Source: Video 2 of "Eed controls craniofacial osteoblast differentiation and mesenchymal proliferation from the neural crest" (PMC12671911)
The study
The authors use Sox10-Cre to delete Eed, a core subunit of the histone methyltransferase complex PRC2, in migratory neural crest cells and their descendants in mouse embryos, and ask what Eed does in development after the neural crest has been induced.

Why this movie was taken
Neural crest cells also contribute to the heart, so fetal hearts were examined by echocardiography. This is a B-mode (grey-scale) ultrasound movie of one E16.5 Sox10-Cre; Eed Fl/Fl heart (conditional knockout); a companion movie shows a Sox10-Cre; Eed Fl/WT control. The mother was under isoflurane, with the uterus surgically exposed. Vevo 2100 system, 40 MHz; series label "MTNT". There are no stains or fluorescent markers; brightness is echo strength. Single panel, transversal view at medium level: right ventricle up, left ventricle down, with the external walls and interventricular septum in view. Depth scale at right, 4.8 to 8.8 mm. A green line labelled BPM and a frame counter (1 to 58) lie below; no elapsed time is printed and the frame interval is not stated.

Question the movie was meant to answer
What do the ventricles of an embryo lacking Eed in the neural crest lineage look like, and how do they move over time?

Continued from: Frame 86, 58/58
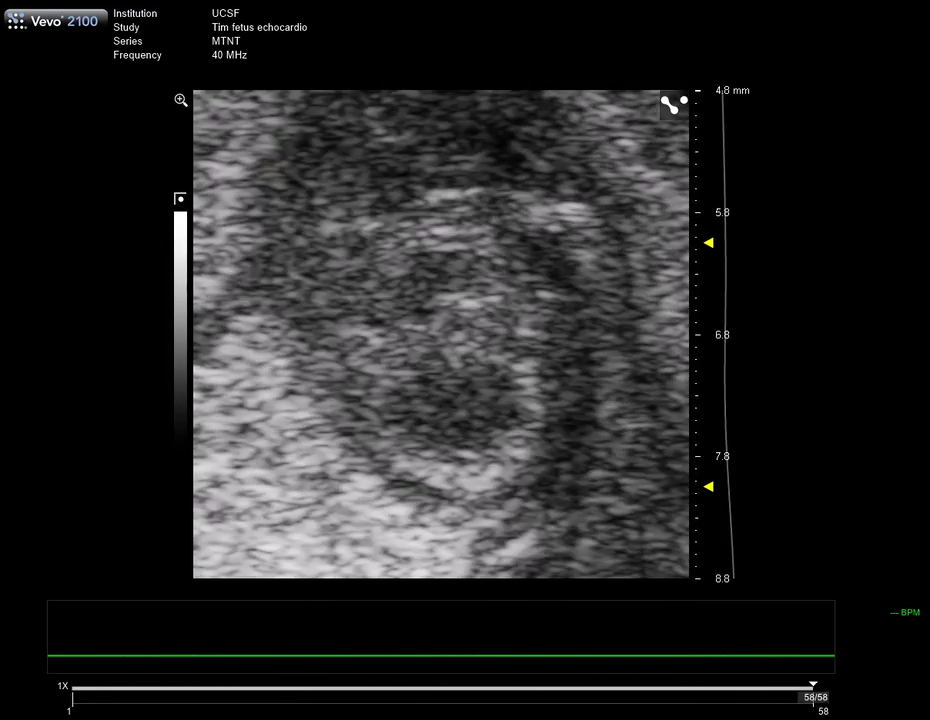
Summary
The two ventricles, separated by the septum, fill and contract about every 13.7 frames, and four successive contractions are evenly spaced to within the frame sampling. Systole was clear around 13–16, 27–30, 41–44 and 54–57/58: the right outer wall and the left far wall each moved inward by about 0.25 to 0.3 mm, the left lumen shrank to a compact core and echoes crowded the right ventricle. Calcium-driven cross-bridge cycling presumably powers this shortening, and calcium removal and elastic recoil the relaxation. Early filling followed at 2–4, 17–20, 31–35 and 45–48/58. After a near-pause, both chambers expanded again at about 12, 26, 39–40 and 53/58, probably from atrial contraction, although no atria were in view. The septum moved much less than the free walls. Slow sideways drift and small depth shifts of the whole field add to the apparent wall movements.

In these mutants, PRC2 loses Eed in the Sox10-Cre lineage. Crest cells build mainly the outflow septum, great arteries and cardiac ganglia, but Wnt1-Cre tracing also finds them in about 17% of the trabeculated muscle near the ventricular base (PMC6721792). Deleting another chromatin regulator, Ankrd11, in neural crest weakens ventricular contraction together with failed outflow septation (PMC11217281), so a ventricular change here need not arise in the muscle itself.

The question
Partly. This mutant heart has two ventricles with a septum between them in this plane, and both contract and relax repeatedly. I saw no standstill, irregular rhythm or immobile wall. Left shortening is uneven, with the lateral wall moving less than the opposite side. A left lumen remains at end-systole; its depth falls by about 36 to 42%, close to the 30 to 40% of normal fetal mice (PMC3951091).

Beside the companion Sox10-Cre; Eed Fl/WT heart, however, the mutant moves less. The control's right outer and left far walls approach each other by about 1 mm per beat, the mutant's by about 0.5 mm, and no clear echo-poor left lumen is left in the control at end-systole. The control beats about every 10.5 frames, with a shorter pause. This fits weaker or less complete contraction in the mutant, but there is one heart of each genotype, the planes and lumen contrast differ, and no frame interval is printed, so neither a heart-rate difference nor an effect of Eed loss is proved. Wall thickness, relative chamber size and a small septal defect cannot be judged reliably.

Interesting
1. Filling has two phases that the ventricles share unequally. The right outer wall makes about half of its outward travel in the late phase, the left far wall only about 15 to 30%. The right ventricle may depend more on the atrial push; late inflow normally dominates on both sides in the fetus (PMC3951091). I am fairly sure of the wall motion, less of its cause, because the left also widens sideways. Pulsed Doppler of both inflows, with an ECG, in mutants and controls would test this.

2. The two sides start shortening together, but the right wall tends to reach its limit about one frame after the left lumen is smallest. At mid-contraction the lag is only about 0.2 to 0.3 frame, and the control shows none that is consistent. Slower force development, load or tilt could explain it. My confidence is low. Faster imaging with strain analysis, plus optical mapping of explanted hearts, would separate electrical from mechanical delay.

3. A thin echo-poor line outside the left far wall persists through the beat and moves with the wall, standing out most in or near systole. It is probably the epicardial border or pericardial fluid; if the former, this wall is about 0.4 mm thick with trabeculae and thickens only slightly. My confidence is moderate that it belongs to the heart's surface and low for the thickness. Multi-plane ultrasound, then histology with epicardial and myocardial markers, could identify it.

